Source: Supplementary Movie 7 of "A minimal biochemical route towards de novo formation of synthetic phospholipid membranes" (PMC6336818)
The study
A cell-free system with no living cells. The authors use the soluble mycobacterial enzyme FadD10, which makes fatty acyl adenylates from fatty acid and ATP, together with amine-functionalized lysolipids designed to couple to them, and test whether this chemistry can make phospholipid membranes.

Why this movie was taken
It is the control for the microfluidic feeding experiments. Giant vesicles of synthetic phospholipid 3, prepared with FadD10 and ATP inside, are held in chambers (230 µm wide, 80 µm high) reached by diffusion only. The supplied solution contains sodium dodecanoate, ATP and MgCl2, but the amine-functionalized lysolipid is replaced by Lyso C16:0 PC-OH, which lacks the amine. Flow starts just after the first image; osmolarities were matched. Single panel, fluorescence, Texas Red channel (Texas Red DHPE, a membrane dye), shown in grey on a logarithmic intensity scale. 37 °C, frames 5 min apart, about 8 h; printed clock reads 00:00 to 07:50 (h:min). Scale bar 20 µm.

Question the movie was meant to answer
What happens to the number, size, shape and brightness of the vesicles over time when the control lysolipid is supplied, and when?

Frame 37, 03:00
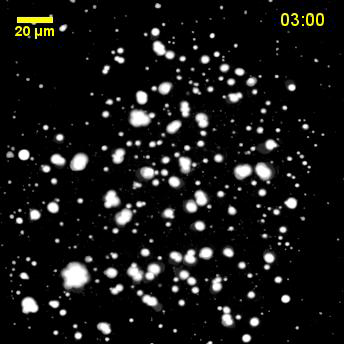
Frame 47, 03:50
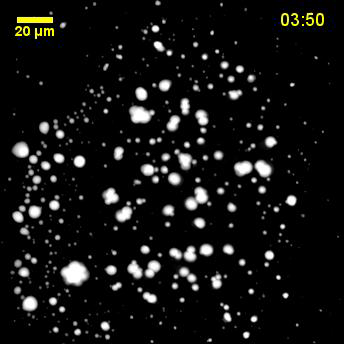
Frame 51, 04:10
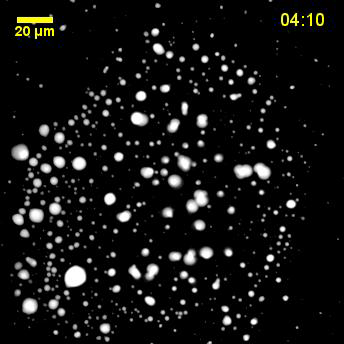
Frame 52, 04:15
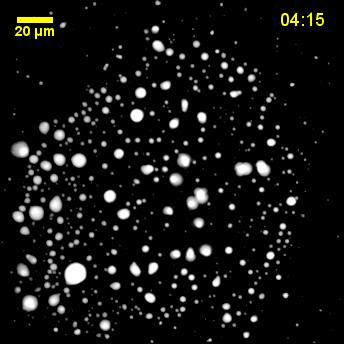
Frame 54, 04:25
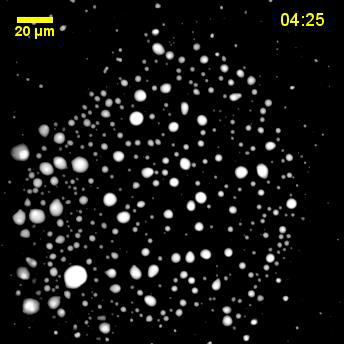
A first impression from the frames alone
Dozens of small dye-bearing bodies appear in apparently empty gaps, in strings, without visible parents. Seen: from about 02:50, and strongly from 03:20 to 04:10, small round bodies appear and enlarge in place, often in roughly spaced strings and bands, where little was visible before. No budding or drifting in is seen. The first cluster arises where the broad thin lobe of the edge vesicle had lain. Inference: a thin lipid film wetting the floor, too dim for the display, may dewet and bead up when amphiphile makes it fluid. Alternatives are condensation of dissolved lipid and amphiphile into droplets ahead of the front, or swelling of pre-existing sub-resolution vesicles. The film idea would link the early membrane spreading to this later wave, which the notes leave unexplained.

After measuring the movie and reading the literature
Small lipid bodies appear in an inward wave
In one control movie, about a hundred small dye-bearing bodies brighten in place in an inward-moving band before everything dissolves; half (57 of 114) sit on faint specks seen hours earlier, the other half have no persistent visible precursor, and in one place a spread lobe is replaced by beads.

Cause could not be tested here. The display is clipped and logarithmic, the focus wanders, and only one control chamber is available. What follows separates what is seen from what is inferred.

Seen: between about 03:00 and 04:15 some 114 small dye-bearing bodies brighten at sites dark shortly before, with about 30 earlier ones along the left margin. They spread roughly inward from the left and appear on the right mostly after 04:00. Each brightens over about 40 minutes with a median movement of half a micrometre, then the bodies merge and dissolve. The paper describes this period as one of minor deformation.

The gaps were not all empty. Faint specks visible at 00:35-01:05 disappear around 02:00 and return at 02:20 with focus. Of 114 births, 57 carry a persistent early speck, against 7% of matched controls. Bodies known to persist are re-found at 89-97%, so misalignment does not explain the other 57. Yet specks predict poorly: 60 of 179 brightened, against 21% of random dark positions.

The film idea has one visible success. Beside the edge vesicle, the outer half of a thin lobe is replaced by six to eight beads by 02:20 while the inner half is still a dim sheet; the beads merge and the parent takes them up by 03:20. The break-up itself is hidden by defocus, and a few specks lay there early. It does not generalise: births fall on early patches no more than controls (12% against 10%), and 1 of 34 other remnants contained a birth. A film too dim to display remains untested. Strings are visible by eye, but neither regular spacing nor direction differs from chance in a simple test.

My best reading, at about 45%, is that small surface-bound lipid bodies take up the supplied amphiphiles together with lipid and dye. Saturated pixels fall in most regions during the wave, but one region gains some between 04:00 and 04:10, and bright area rises clearly only on the far left, so transfer is an inference. Condensation at sites without specks is the main rival.

None of four reactive movies shows such a wave, though they are a different condition. Movie 6's sudden carpet is an old pattern made brighter.

The nearest paper I opened shows small vesicles swelling before Tween-20 lysis. What remains is the inward band, the births without visible precursors and the single beaded lobe. This is a new case of a known kind, seen once.

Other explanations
1. Condensation of lipid-amphiphile droplets at sites with nothing before (about 25%). FOR: 57 of 114 births lack a persistent speck and rise alike; band geometry; later liquid-like merging. AGAINST: sevenfold excess on old specks; absence of a speck on a black-clipped display is weak evidence; bulk test with related C18:1 lysolipid gave a clear solution, though without pre-existing lipid.
2. Dewetting of a spread film, the first reader's idea (about 15% for the wave; about 75% for the one lobe). FOR: the lobe; flat patches also in reactive runs; slightly higher film level at birth sites (0.6 against 0.3 grey levels; early 1.0 against 0.5), though near zero. AGAINST: births on early patches 12% against 10% of controls, early births 10% against 11%; of 34 other patch remnants, 1 contained a birth and 5 (including it) had one within 10 px, counting frame-51 births only. For the lobe, early specks in its box leave swelling of resident specks possible. A film below the display floor is untested.
3. Focus or display only (about 10%). FOR: refocus demonstrably hides and reveals specks. AGAINST: the wave lasts about 40 min, moves and is not a step.
4. Arrival from other planes (about 5%). AGAINST: median movement 1 px; vertical arrival in place is not excluded in a single plane.

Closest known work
Nearest opened: PMC9208007 (passages): Tween-20, even below its critical micellar concentration, makes submicrometre and surface-tethered vesicles swell and permeabilise before lysis; it cites vesicle fusion and swelling by SDS. Same: small vesicles enlarge before surfactant lysis. Left as new: an inward band in a diffusion-fed chamber, bodies where no precursor is visible, and one spread lobe replaced by beads.
PMC9097520 (opened, passages): giant vesicles fuse to glass or plasma-treated PDMS into flat patches. Same: spreading. Different: no amphiphile-driven beading in the passages read.
PMC9626702 and PMC9148023 (not opened; abstract openings): medium-chain amphiphiles disrupt supported or tethered bilayers; the latter mentions budding and tubules as usual readouts.
PMC8399221 (not opened; abstract): morphological transformations of surface-adhered amphiphile assemblies.

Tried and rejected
Film dewetting as the general source: overlap with early patches equals control, 1 of 34 other remnants contained a birth. Regular spacing and vertical alignment: not shown. Repeat in Movie 6: a brightness step on an old speck pattern. Specks as sole origin: 57 of 114 births lack one, and only 60 of 179 specks brightened. A first speck control excluding positions bright at frame 51 was biased and was replaced by one matched for earlier darkness and distance to bright vesicles. Lipid mass balance: not possible on the clipped log display. Eight literature searches (titles and abstracts) gave no match for a bead or droplet wave; the count refers to what was listed and absence is weak evidence.

